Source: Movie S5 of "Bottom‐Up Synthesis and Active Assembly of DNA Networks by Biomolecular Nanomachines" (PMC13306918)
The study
The authors work with purified components, without cells. They attach primer and circular-template DNA to microtubules by click chemistry, let Φ29 DNA polymerase lengthen the DNA by rolling circle amplification, then place these microtubules in a flow cell coated with kinesin motor proteins and add ATP. They ask how motor activity affects the arrangement of the DNA.

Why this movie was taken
It follows individual DNA-carrying microtubules and the DNA around them on the kinesin surface with ATP present. It is a confocal time series, one field, with two merged channels: microtubules in red, DNA in green; places where both signals overlap look yellow. Images were taken every 3.0 s and are shown at 7 frames per second; the file contains many repeated frames. No clock or scale bar is printed; microtubules in the study average about 7.4 µm long. The polymerase time and tubulin concentration for this movie are not stated.

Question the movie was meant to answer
What happens over time to the shape, position and contacts of the DNA, and to the movement of the microtubules near it, when the motors are supplied with ATP?

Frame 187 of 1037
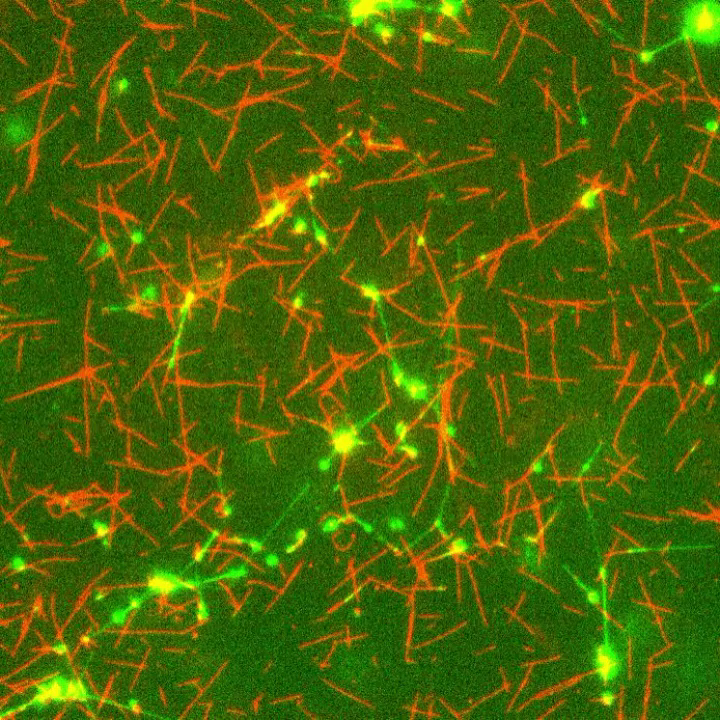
This is a reconstituted motor system. Surface-bound kinesins hydrolyse ATP and step toward microtubule plus ends; because the motors are anchored, the filaments should glide with their minus ends leading. Some microtubules carry primer and circular template, from which Φ29 polymerase has spun out long, repetitive single-stranded DNA. Such DNA is a flexible coil that can entangle with its neighbours, so it could act as a soft tether. The experiment asks whether gliding filaments drag, stretch, join or break that DNA, and whether the DNA in turn slows or steers them.

At this point the DNA is already unevenly arranged. Much of it sits in compact clumps, several overlapping microtubules. The large central clump sends out short DNA spikes and one straight arm, but filaments are no denser around it than elsewhere, so size alone does not make a clump a strong trap. Other DNA runs as thin, nearly straight strands between clumps or out to filaments, some more than 10 µm long. A relaxed coil would not span such distances straight, so these strands are probably under tension from motors pulling on attached microtubules, although earlier flow could also have stretched them. Most microtubules lie in many directions with no visible DNA, and a few curl into small loops, consistent with a leading tip being pinned or deflected. One frame cannot show which filaments are moving.

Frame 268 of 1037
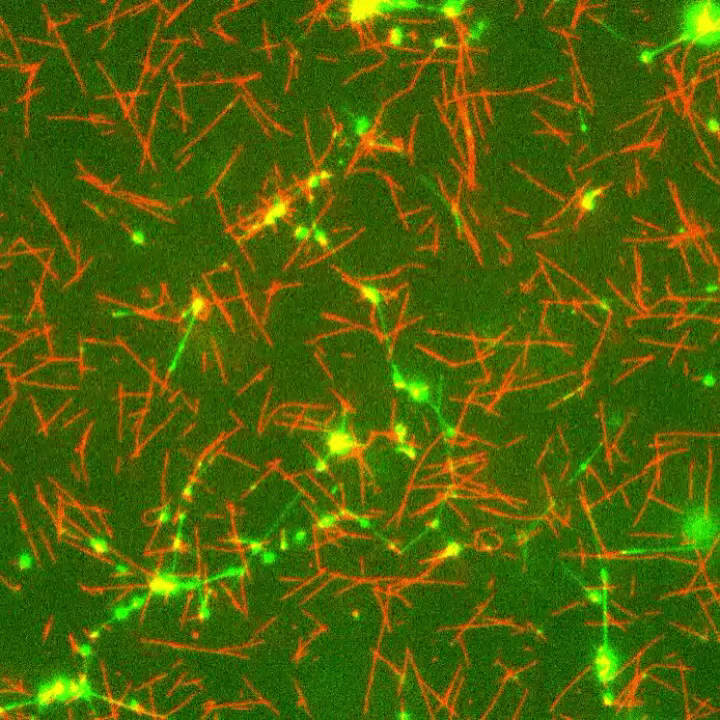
The motors are clearly active: DNA-free microtubules glide at about 0.5 µm/s and nearly all have exchanged positions, while the large DNA clumps stay put, so the gliding filaments do not drag these masses along. Filaments are sparse around the central clump for most of the interval and rise only slightly late, so it holds few of those that pass.

Smaller DNA does move. One compact piece travels more than 25 µm from above and left of the central clump to the lower left at about 0.46 µm/s, essentially the gliding speed, so a microtubule is probably towing it. Late on it meets a beaded strand that has straightened upward from the lower-left clump, but it crosses and comes away on the far side beside a curled filament. Two coils can therefore touch without entangling.

Contacts are also lost: the central clump's straight arm, stable through the first half, disappears abruptly, suggesting breakage or release and recoil. Right of the central strand, a faint straight strand of roughly 15 µm runs among aligned microtubules. Before mid-interval its lower contact goes, and only a shorter piece remains above as those filaments move on as a group, consistent with release and recoil after they pulled on it.

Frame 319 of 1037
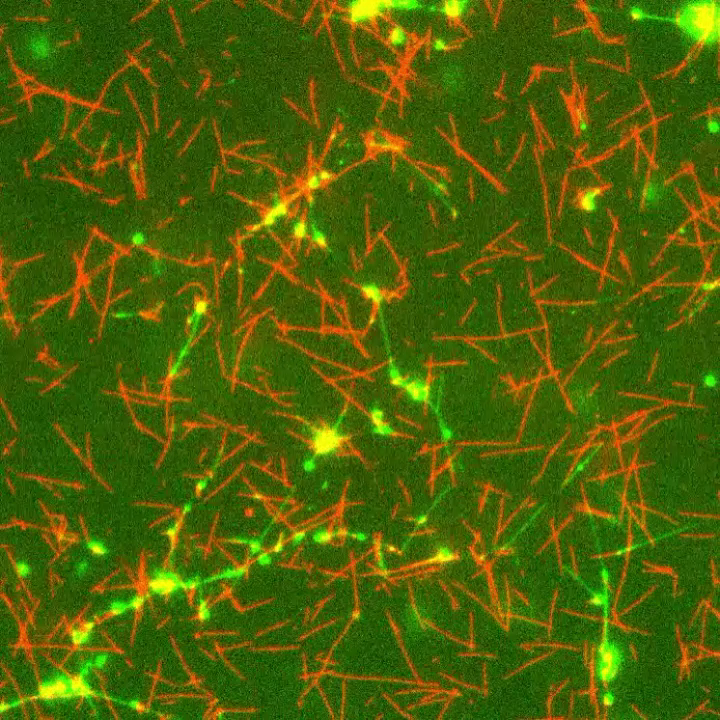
Motor forces now reach even the large DNA masses, which had stayed put until now: the central clump slides sideways by almost 1 µm within a single 3 s step early in the interval, then stops. Its small satellite and the separate pair of DNA clumps beside it shift the same way at about the same time, while the larger clump above right barely moves. Probably microtubules pulled this local group through shared DNA too thin to see, until slack ran out or the filaments let go.

Elsewhere the DNA acts as a flexible tether. The satellite of the upper-right clump swings around its anchor while its strand keeps nearly the same length, so it has been redirected without obvious stretching. The scattered beads of the long lower-left strand line up into a smoother arch, consistent with tension along connected coils.

DNA-free microtubules keep exchanging, and most strands persist as they pass, so contact alone rarely captures filaments or cuts DNA. Some diffuse DNA patches come and go, probably unattached coils drifting above the surface.

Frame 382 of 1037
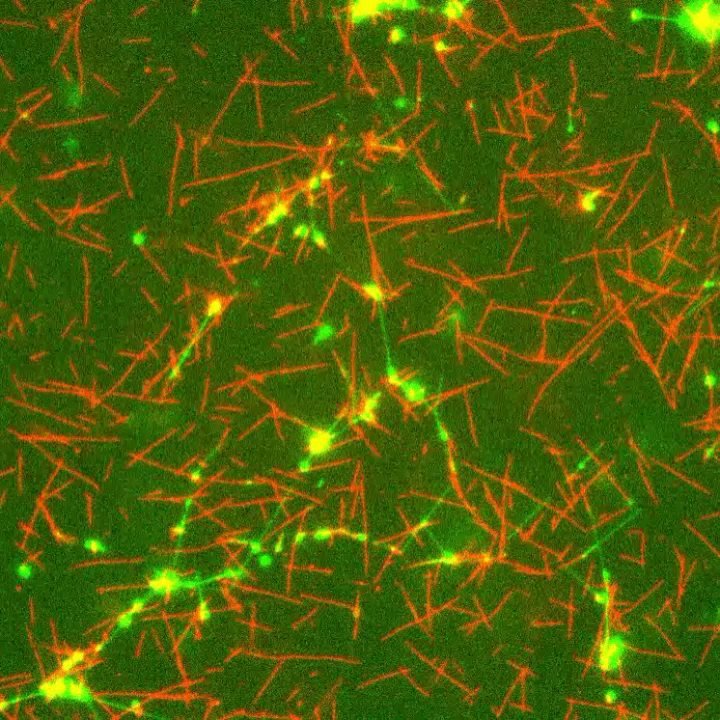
Passing filaments are now carrying separate DNA pieces into contact. The small DNA piece left of the short left-hand strand stays apart at first, then about midway arrives at the strand's upper end amid a knot of microtubules. Most of these filaments later leave, but the end stays enlarged, so the DNA probably entangled while its carriers escaped or were shed. That end has also moved sideways and the strand has swung with little lengthening, again like a tether.

The pair beside the central clump also gains DNA. Around mid-interval a short DNA-bearing microtubule comes up from below and meets the pair. Microtubules then gather there, and the pair changes shape and is pulled more than 1 µm toward the strand above. As the filaments thin out, a straight DNA bridge to the central clump remains. Delivery, pulling and entanglement have probably joined two clumps that were separate.

At lower left, the beaded chain is drawn down into a straighter line reaching the bottom clump, consistent with tension through a new contact. Meanwhile its link to the arch looks thinner or interrupted; that pull may have strained or broken it, though a very thin strand could remain below detection.

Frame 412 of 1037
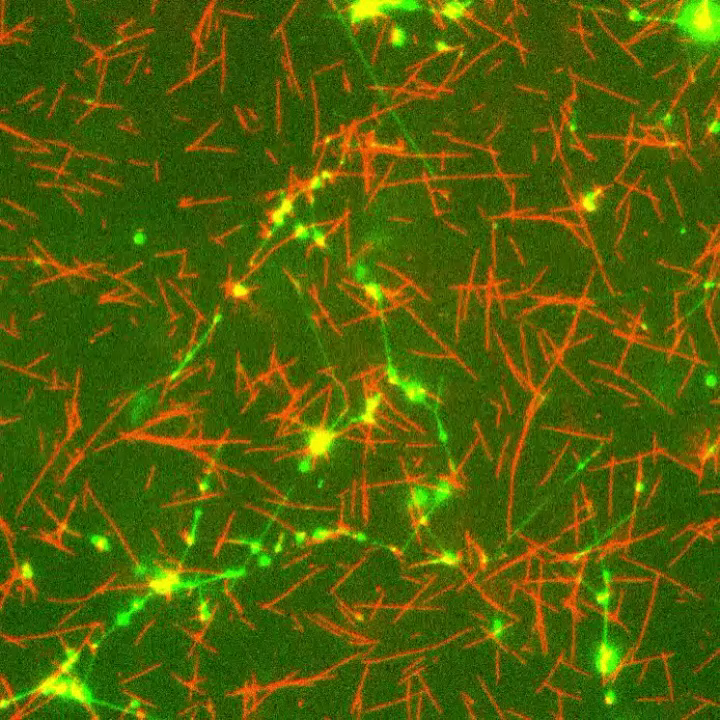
Motor pulling now draws out new DNA strands at close to the speed of gliding. A faint strand below the top clump starts at roughly 10 µm; its upper end advances at about 0.5 µm/s until it reaches the top clump around mid-interval, and the strand is then about 20 µm long and straight. A second strand grows out of the DNA pair beside the central clump toward the upper left, from about 6 µm to about 14 µm, led by a short segment carrying both microtubule and DNA signal. That is what is expected if a gliding filament takes hold of a coil that is anchored at its other end and pulls it out. Drifting liquid is a poor explanation, as the growing ends keep pace with the filaments and most other DNA does not move.

Elsewhere pulling separates a recent contact. The enlarged upper end of the left-hand strand first lines up with microtubules reaching the DNA chain above it, then midway shifts toward that chain, leaving a gap. The strand barely shortens, so a thread below detection may still hold it.

Late on, the lower-left vertical chain loses its straight link to the bottom clump, consistent with release. New compact DNA appears near the end of the central strand after a diffuse patch there, perhaps a drifting coil captured.

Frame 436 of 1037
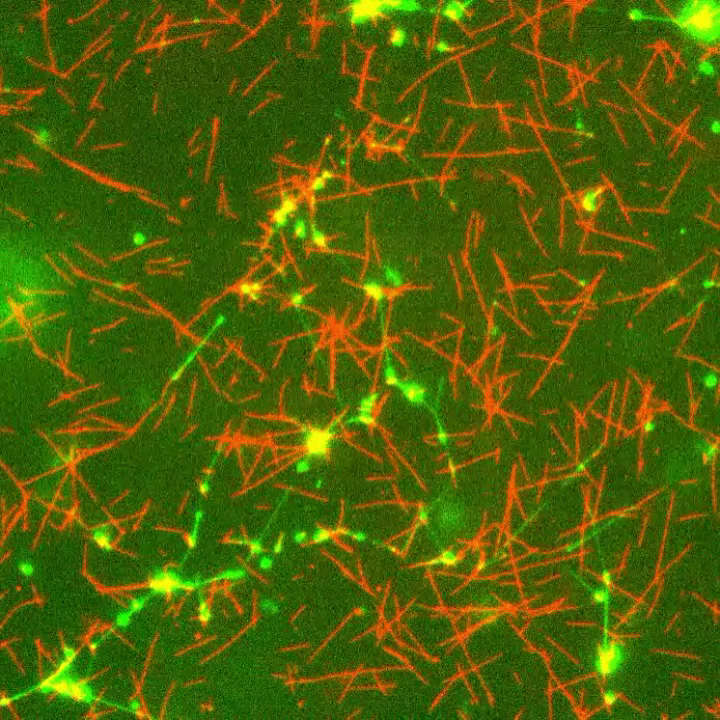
A strand that the motors had drawn out now recoils. The long strand below the top clump keeps its length early on, then its upper end pulls back over several images, at first by about 3 µm in 3 s, roughly twice the gliding speed, until only the original short piece remains. Its upper contact probably failed, and the stored tension drew the coil back.

The other new strand, from the pair toward the upper left, stays straight and still lengthens slightly. A DNA bead leaves the neighbourhood of the central strand's upper end and travels sideways at close to gliding speed to this strand's upper part, so it is probably carried by a microtubule. Just below, microtubules converge into a star-like knot that lasts to the end, perhaps snagged by remaining DNA.

The DNA newly gathered at the lower end of the central strand is not firmly captured. It touches the strand, swings away, returns as a compact mass by mid-interval, then becomes diffuse and slips away while the strand persists. The final blur probably means it has lifted out of the focal plane rather than unravelled.

Elsewhere, the left-hand strand straightens early and stays straight, probably because a motor-driven filament took up its slack. Other filaments keep exchanging, and the large clumps and arch hold position.

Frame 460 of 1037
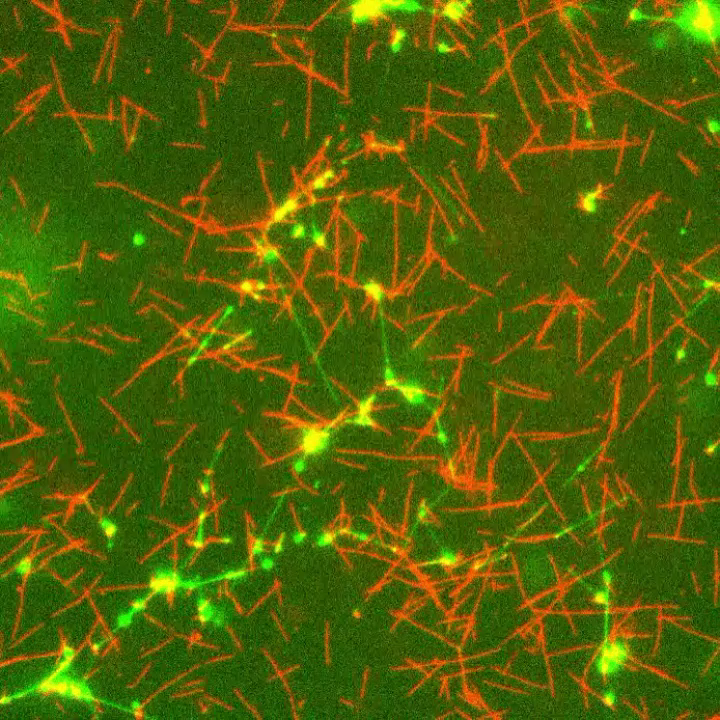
A motor carries one DNA bead past a stretched strand without disturbing it. The bead below the left chain elongates early on into a short DNA-bearing microtubule, which keeps gliding steadily lengthwise across the strand's upper part toward the left-hand strand. The strand itself, running straight to the pair beside the central clump, stays in place throughout, so the crossing neither caught nor cut it. The star-like knot beside this strand disperses, so those filaments were only briefly held.

The left-hand strand holds still until mid-interval, when a diffuse coil touches its lower end. Both its ends then shift abruptly toward the left chain, and it shortens slightly. Its lower anchor probably let go, allowing an unseen thread to pull it upward, which supports the hidden link suggested earlier.

Late on, microtubules bunch at the central strand's lower end, perhaps snagged by its DNA. The large clumps and the arch stay nearly fixed.

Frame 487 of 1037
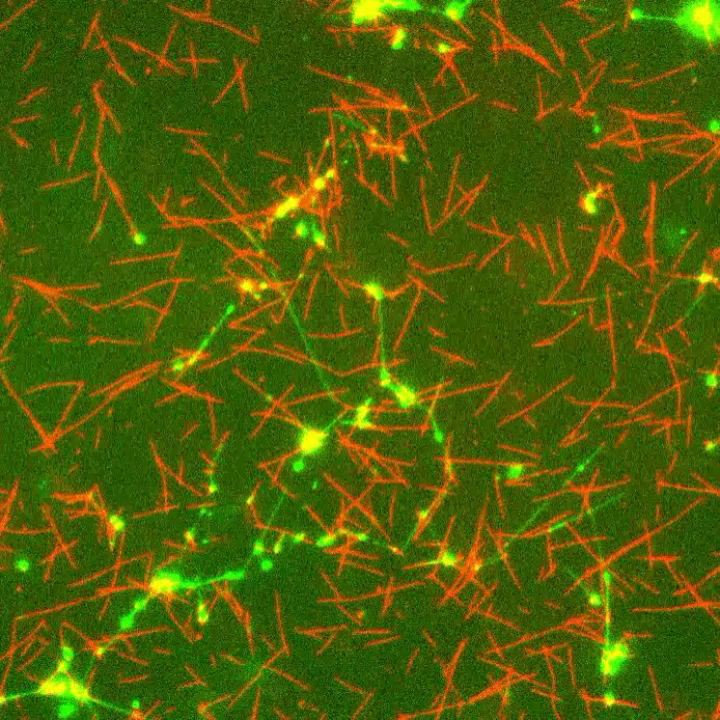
Microtubules bunched at the central strand's lower end do not stay trapped: the knot loosens and has dispersed by mid-interval, so any snag was temporary. Filaments then line up along a curved path from this strand through the small DNA bead to the arch's right end, and the arrangement lasts. A faint DNA thread already ran along part of this route, so the filaments are probably held or guided by it.

The DNA-bearing microtubule beside the left-hand strand seems to reach its lower end by mid-interval. That end later carries a bead, and the strand is somewhat longer, which fits motor-driven re-extension through a new contact. Meanwhile, the lower-left vertical chain loosens into separated beads soon after mid-interval, suggesting lost tension or breakage.

Late on, a diffuse coil right of the central strand becomes compact beside a microtubule, probably captured from solution. The two long, straight strands at lower right persist as filaments cross them, so passing contact rarely severs stretched DNA.

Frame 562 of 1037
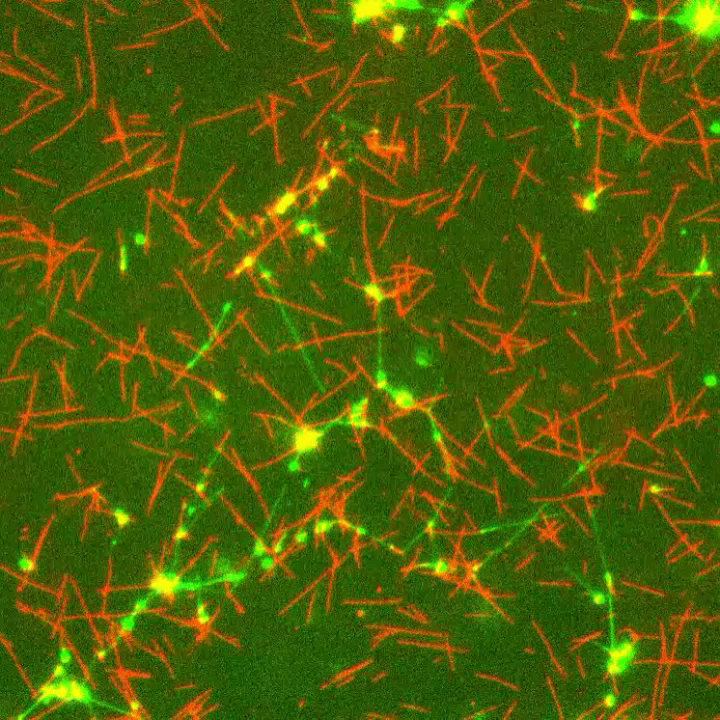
Motor pulling continues to rearrange DNA strands around nearly fixed large clumps. Right of the arch, one of two crossing long strands slides lengthwise toward the arch by about 6 µm in the first half, while keeping its length near 9 µm and turning only slightly. A strand that moves end-on without stretching is probably carried by a microtubule lying along it, or passed between filaments, rather than drawn from a fixed coil. The strand rising from the lower-right clump keeps its place and length throughout, so it bears passing filaments without yielding. At lower left, the scattered beads line up again by mid-interval into a chain reaching the large clump below, so my suspected breakage was more likely slack, or was followed by re-entanglement.

The cluster below the left chain jumps early toward that chain and stays, while filaments align along it, yet the strand toward the central pair survives. The left-hand strand loses its end bead without collapsing; a small DNA-bearing microtubule then heads away and curves upward, probably carrying that bead. The compact coil right of the central strand disappears, so its capture was temporary. DNA-free filaments keep exchanging around these structures.

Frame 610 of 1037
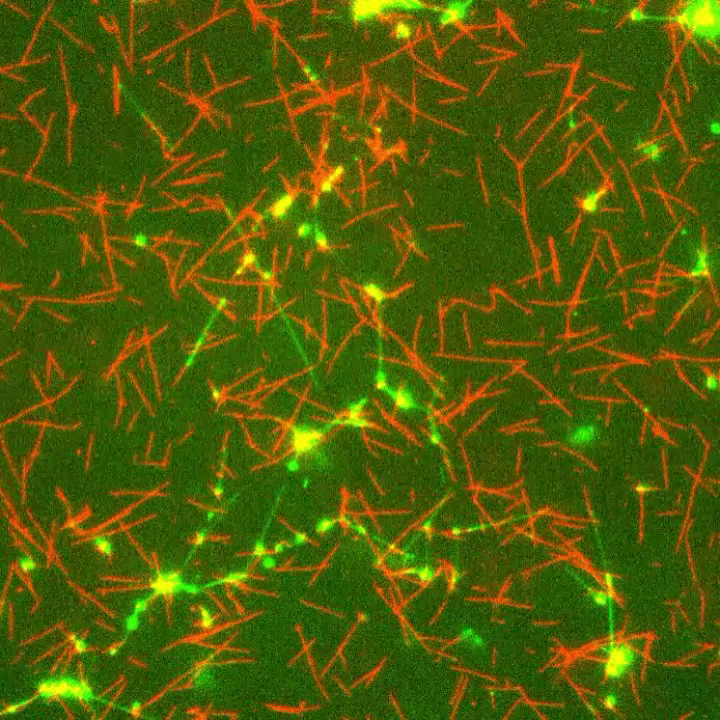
Motor-loaded DNA strands are giving way at single contacts while the rest of the network holds. Below and right of the central strand, one of two long converging strands loses its upper-right attachment early. Its lower cluster then appears linked to the near end of the surviving strand, consistent with release and recoil onto a neighbour. That end slides toward the arch around mid-interval and later the strand carries more beads, so the coil is probably being redistributed along it. In the second half the left chain also splits: the DNA joining its two main parts disappears abruptly and does not return, leaving a gap of a few micrometres.

The small DNA-bearing microtubule that had curved away probably continues upward; by the end a thin, straight strand joins DNA there to a second filament, as if the two are drawing out shared DNA.

Late on, the bottom-left clump abruptly loses its upward peak and flattens, with a separate bead beside it, suggesting a sideways pull or a lost upper tether. The vertical beaded chain bows sideways without scattering. The long lower-right strand stays unchanged in place and length.

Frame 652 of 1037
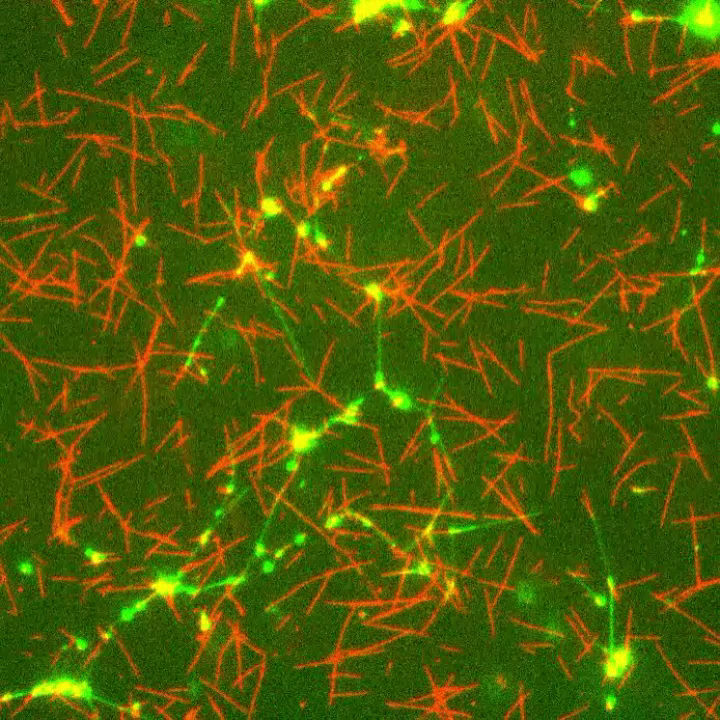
Anchored DNA probably catches filaments for a time while the motors keep driving them, so contacts accumulate at the upper end of the central strand. A filament touching that end stays hooked for much of the interval, which fits a pinned tip being bent by motors further back. Late on, microtubules bunch there, yet the strand and its anchor hardly move, so it bears the load.

Other links are short-lived. The thin strand that joined two filaments at upper left is gone early, consistent with breakage or release. The cluster below the left chain rounds up, then shifts slightly outward late. The left-hand strand goes from straight to bowed as a nearby small DNA piece closes on its lower end, suggesting slack or a sideways pull.

Near the end the arch opens a gap, and its right part becomes a smoother, more continuous segment, probably pulled away from its neighbouring bead, though a thin thread may remain. The strand to its right also looks smoother, so its coils may have been drawn out. A diffuse coil above the central strand comes and goes without being captured.

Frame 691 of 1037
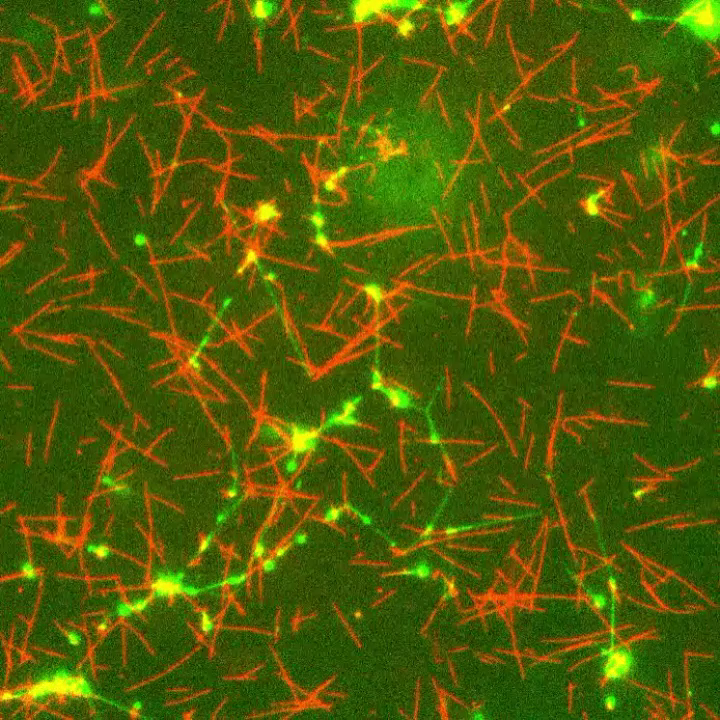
Motor-driven filaments keep loading the DNA network, which responds mostly by straightening. The arch's beads realign early with those from the lower-left clump and stay in line, and its crest sharpens between straight flanks. The gap I reported was therefore probably a slack or undetected connection rather than a break. The left-hand strand also straightens early without clear lengthening, and microtubules briefly bridge its upper end to the cluster above; when they leave, the strand stays straight.

DNA contacts probably pin filament tips too. Just above the left chain, a microtubule curls against a DNA-bearing piece from mid-interval and stays looped, as expected if rear motors keep pushing a held tip. Late on, filaments converge on the lower end of the thin strand below the cluster, though some may be passing.

At the end, two adjacent DNA clumps abruptly swing into line beneath that looped filament's DNA, suggesting a pull through a shared tether. The coil beside the upper-right clump drifts off late, so it was only loosely held.

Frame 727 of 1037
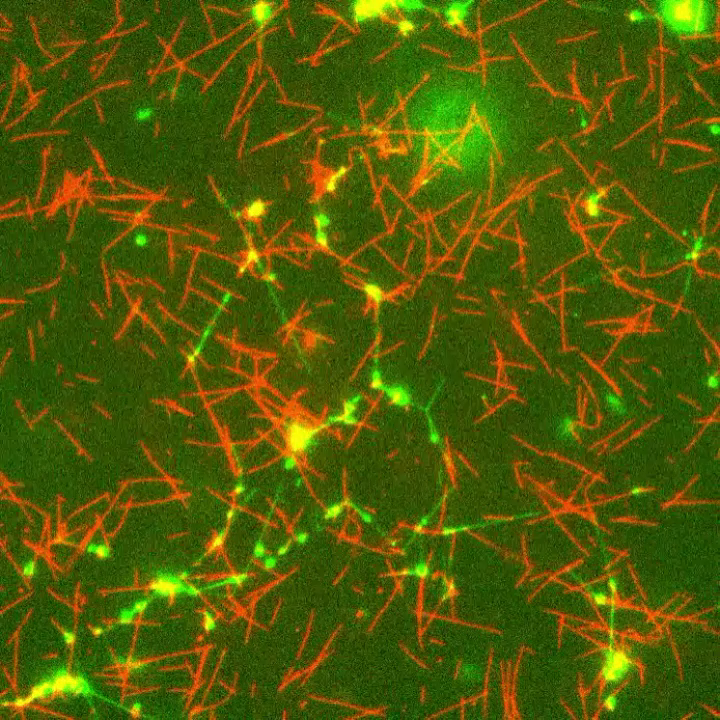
The central DNA clump is probably catching filaments again: microtubules crowd its upper-left side in the second half, reaching nearly twice the field's average density, and the crowd has barely thinned by the end, with several filaments ending on the clump. It barely moves, so pulls in different directions may cancel, or surface attachment bears the load. Filaments gathered at the lower end of the thin strand above it leave early, so they were only passing or briefly held. A small knot forms on that strand late, yet it stays straight, probably pinned at both ends.

The looped filament above the left chain gives way to a bunch of microtubules by the end; its tip probably escaped.

The faint, straight DNA strand between the arch and the central clump, traceable since the start, survives the crowding nearby, so it is a durable tether. The arch again breaks up into offset beads, suggesting uneven tension.

Late on, the large upper-right clump shifts by more than 1 µm toward its stationary satellite, shortening the gap, so even this anchor yields, either to a pull or to partial detachment.

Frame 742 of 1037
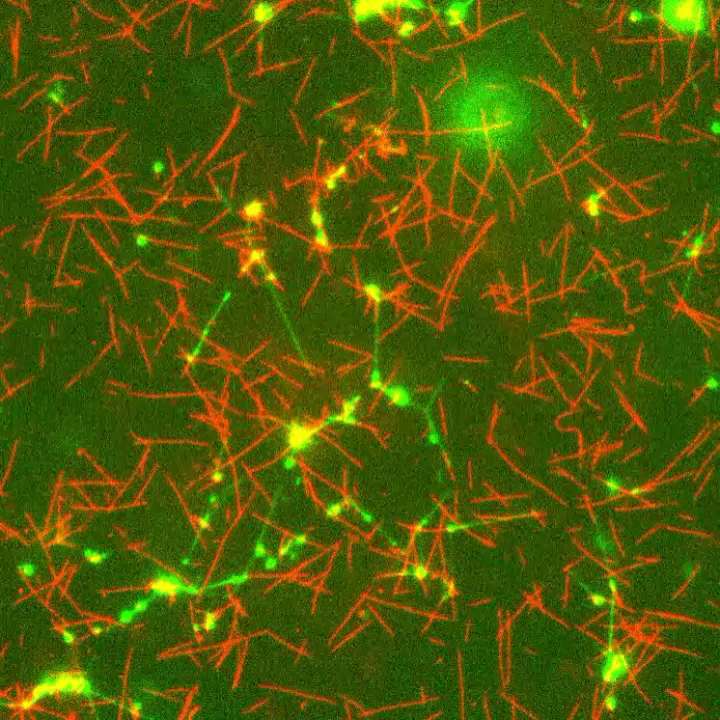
The motors keep shedding filaments from DNA while shifting the weaker tethers. The crowd at the central clump thins steadily until filaments there are no denser than elsewhere, and the bunch at the left chain's upper piece disperses, so most of that capture was brief. The knot on the thin strand below the left cluster also goes by mid-interval, leaving the strand straight and unmoved, which supports a pin at each end.

At lower left, the beaded chain swings sideways by about half a microtubule length and ends as separated beads, consistent with a pull at its upper end while its base stays anchored. The bottom-left clump loses the thin strand to its neighbouring bead and becomes more compact, probably by release and recoil.

The long strand right of the arch keeps its length of about 12 µm and its angle as filaments cross it, so passing contact neither cuts nor redirects it. Nearby, a filament curls into a loop with no DNA visible on it; a defective motor may be pinning its tip.

